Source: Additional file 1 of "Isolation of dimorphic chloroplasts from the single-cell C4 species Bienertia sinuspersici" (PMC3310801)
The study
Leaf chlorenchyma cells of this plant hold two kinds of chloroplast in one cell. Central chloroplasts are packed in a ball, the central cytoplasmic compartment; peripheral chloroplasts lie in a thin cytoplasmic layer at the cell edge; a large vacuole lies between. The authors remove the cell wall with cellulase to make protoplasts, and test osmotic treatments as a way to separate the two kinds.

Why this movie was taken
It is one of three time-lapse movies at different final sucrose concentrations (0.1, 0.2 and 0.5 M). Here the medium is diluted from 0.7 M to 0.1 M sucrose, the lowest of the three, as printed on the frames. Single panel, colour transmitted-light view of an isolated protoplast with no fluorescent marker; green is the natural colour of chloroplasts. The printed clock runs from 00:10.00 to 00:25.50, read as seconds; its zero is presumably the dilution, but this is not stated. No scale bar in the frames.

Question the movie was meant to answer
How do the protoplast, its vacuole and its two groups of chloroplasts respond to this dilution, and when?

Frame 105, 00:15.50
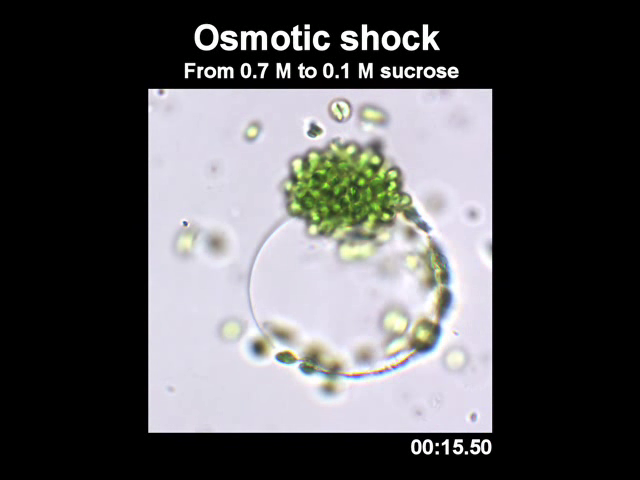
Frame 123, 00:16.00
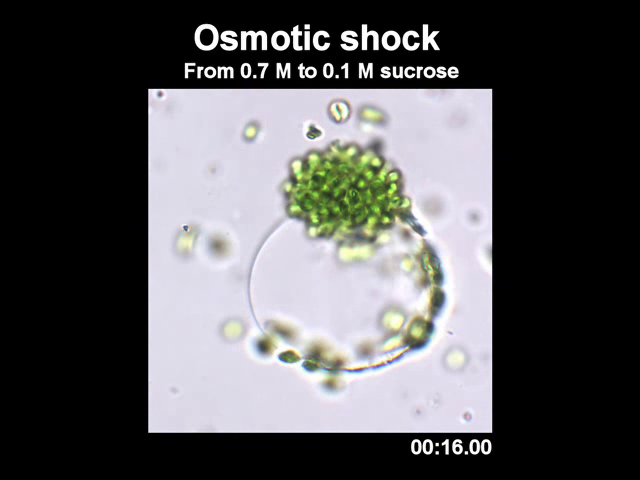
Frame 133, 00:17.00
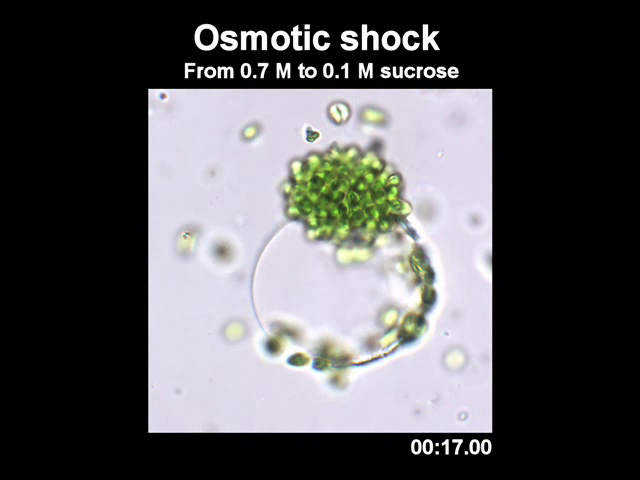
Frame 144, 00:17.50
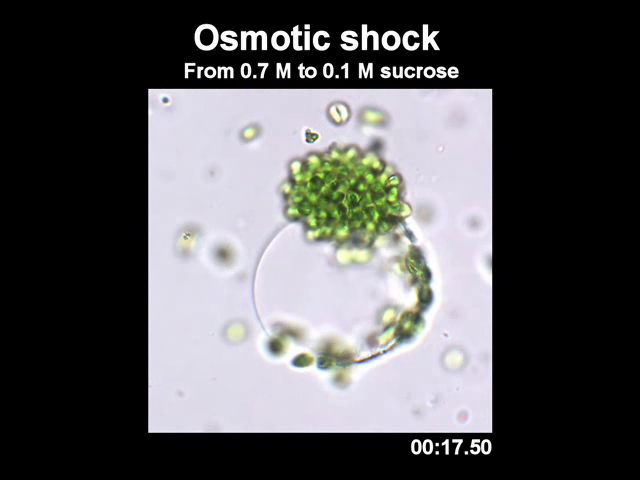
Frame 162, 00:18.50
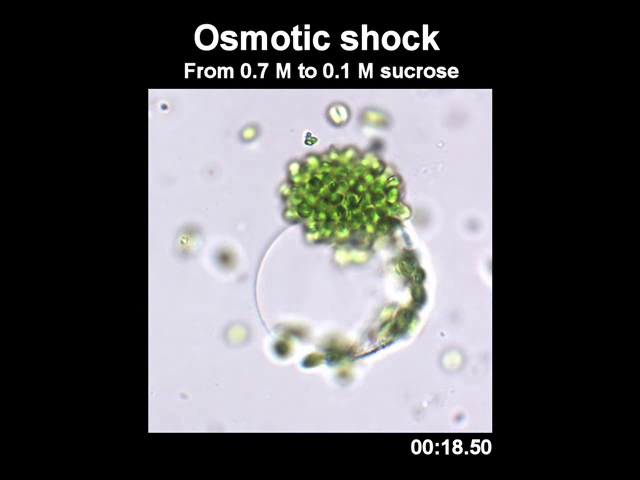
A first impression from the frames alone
Vacuole shrinks steadily in a medium that should swell it. Seen: the width falls by about a third over about ten seconds, faster at first, without collapse, re-swelling or a second burst. Established: an intact vacuole richer in solute than 0.1 M sucrose should gain water. Inference: a persistent small leak fits. So does a tonoplast made generally permeable to solutes, with residual tension or contracting cytoplasm then squeezing water out. The second option would need no single tear. Change in depth or focus could mimic part of the narrowing.

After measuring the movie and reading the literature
A burst plant vacuole deflates slowly, staying round
In the one cell filmed in very dilute sugar solution, the big vacuole swells and then shrinks smoothly by about a third of its width over eleven seconds instead of popping, most simply because it has sprung a leak that the movie does not show.

Untested first: the cause. There is no dye, no depth and only one cell at 0.1 M. What follows about a leak is inference.

What is seen, in 1 of 1 vacuole: after dilution from 0.7 to 0.1 M sucrose the cell swells, the ball of central chloroplasts comes out at about 13.5 s, and a large rounded vacuole remains with a bare left wall and a chloroplast-bearing right and lower side. It swells for another second, then reverses between 14.5 and 15 s. Its width falls from 212 to 138 px in 11 s, decreasing at 22 of 22 half-second steps, and its lower edge rises (kymographs). The chloroplast ball grows in area meanwhile, so this is not a zoom change. The bare wall stays thin but pales, so some focus or contrast drift is present.

The first reader missed that the two sides differ. The chloroplast-bearing side moves in fast and then almost stops; the bare wall advances steadily to the end. The early speed belongs to the side carrying cytoplasm and perhaps plasma membrane remnants, which Figure 1D shows around a released vacuole. Recoil there is plausible, not shown.

The other movies give a contrast of one object each. At 0.5 M a vesicle pinched off the cell swells and levels off. At 0.2 M a vacuole the authors call intact narrows too, but by about 7%, of which over half falls at a focus change. This counts somewhat against reading all shrinkage as a burst; the difference in size still favours one at 0.1 M.

A sealed vacuole richer in solute than its bath should not shrink, and the authors report bursting at 0.1 M and count no vesicles there after 10 min. A leaky vacuole is therefore very likely (0.85). Whether through a small opening, perhaps hidden under the ball, or through a generally permeable wall is open; tracking nearby particles failed to decide because of bath flow and mixed directions.

The paper reports the burst and Figure 3A shows the smaller vacuole, but the text describes continued expansion, bursting and collapsed strings, not a slow rounded deflation. The nearest result I opened is in artificial vesicles that swell, open a pore, shrink and reseal in cycles; others stay round but leaky after electric pulses. Seven searches of open papers found no time course for a plant vacuole. What is left as new is small: how one burst vacuole empties.

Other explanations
(1) Tonoplast generally solute-permeable without a tear, with tension or cytoplasm squeezing fluid out: about 0.25. For: smooth wall, slow pace, steadily moving bare wall. Against: abrupt reversal; the paper reports bursting. Particle tracking could not separate this from a local leak: horizontal drifts are mixed (left +20, +10, +9, +4 but one -14; right -21, -34, -1 but one +11 px) over a downward flow of up to 42 px. (2) Constant volume with deepening or tilt: 0.05. Both visible directions shrink and depth would have to grow roughly twofold; not excluded by 3D data. (3) Focus or zoom: below 0.05; the ball grows while the vacuole shrinks. (4) Bath becoming hypertonic again: about 0.05; the ball area grows, though settling or focus may add to it. (5) Recoil of a plasma membrane and cytoplasm remnant rather than of the vacuole: explains part of the right-side movement, but not the inward movement of the bare left wall.

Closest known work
Nearest: PMC4197780 (opened, passages): giant lipid vesicles in a hypotonic bath swell, open a pore for about 1 s, leak, shrink and reseal in cycles. Same swell-then-leak logic; here there is one shrinkage of at least 10 s, no resealing or second swelling, in a plant vacuole. PMC3310801 (source, opened): reports bursting, not the slow deflation. PMC8188222 (opened, passages): electroporated charged vesicles can stay round yet leaky through submicroscopic pores. PMC5024706 (opened, passages): beet vacuoles in falling osmolality swell to a volume set by water and solute permeabilities; no lysis. PMC11476917 (abstract only): isolated beet vacuoles eventually rupture. Left as new: only the time course and rounded shape of one bursting plant vacuole as it empties.

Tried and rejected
Circle fits to the left arc (radius about 86 at 15 s to 64 px at 25.5 s): the arc is short and late fits are poor, so edge-to-edge width is used. Inside minus outside brightness: near 0 throughout, including before shrinkage, so uninformative on contents. Particle tracking to tell a local hole from a leaky wall: inconclusive because of background flow. My first statement that the 0.2 M vacuole keeps its size: narrowed after re-measuring. Zoom and repeated frames as causes: rejected.

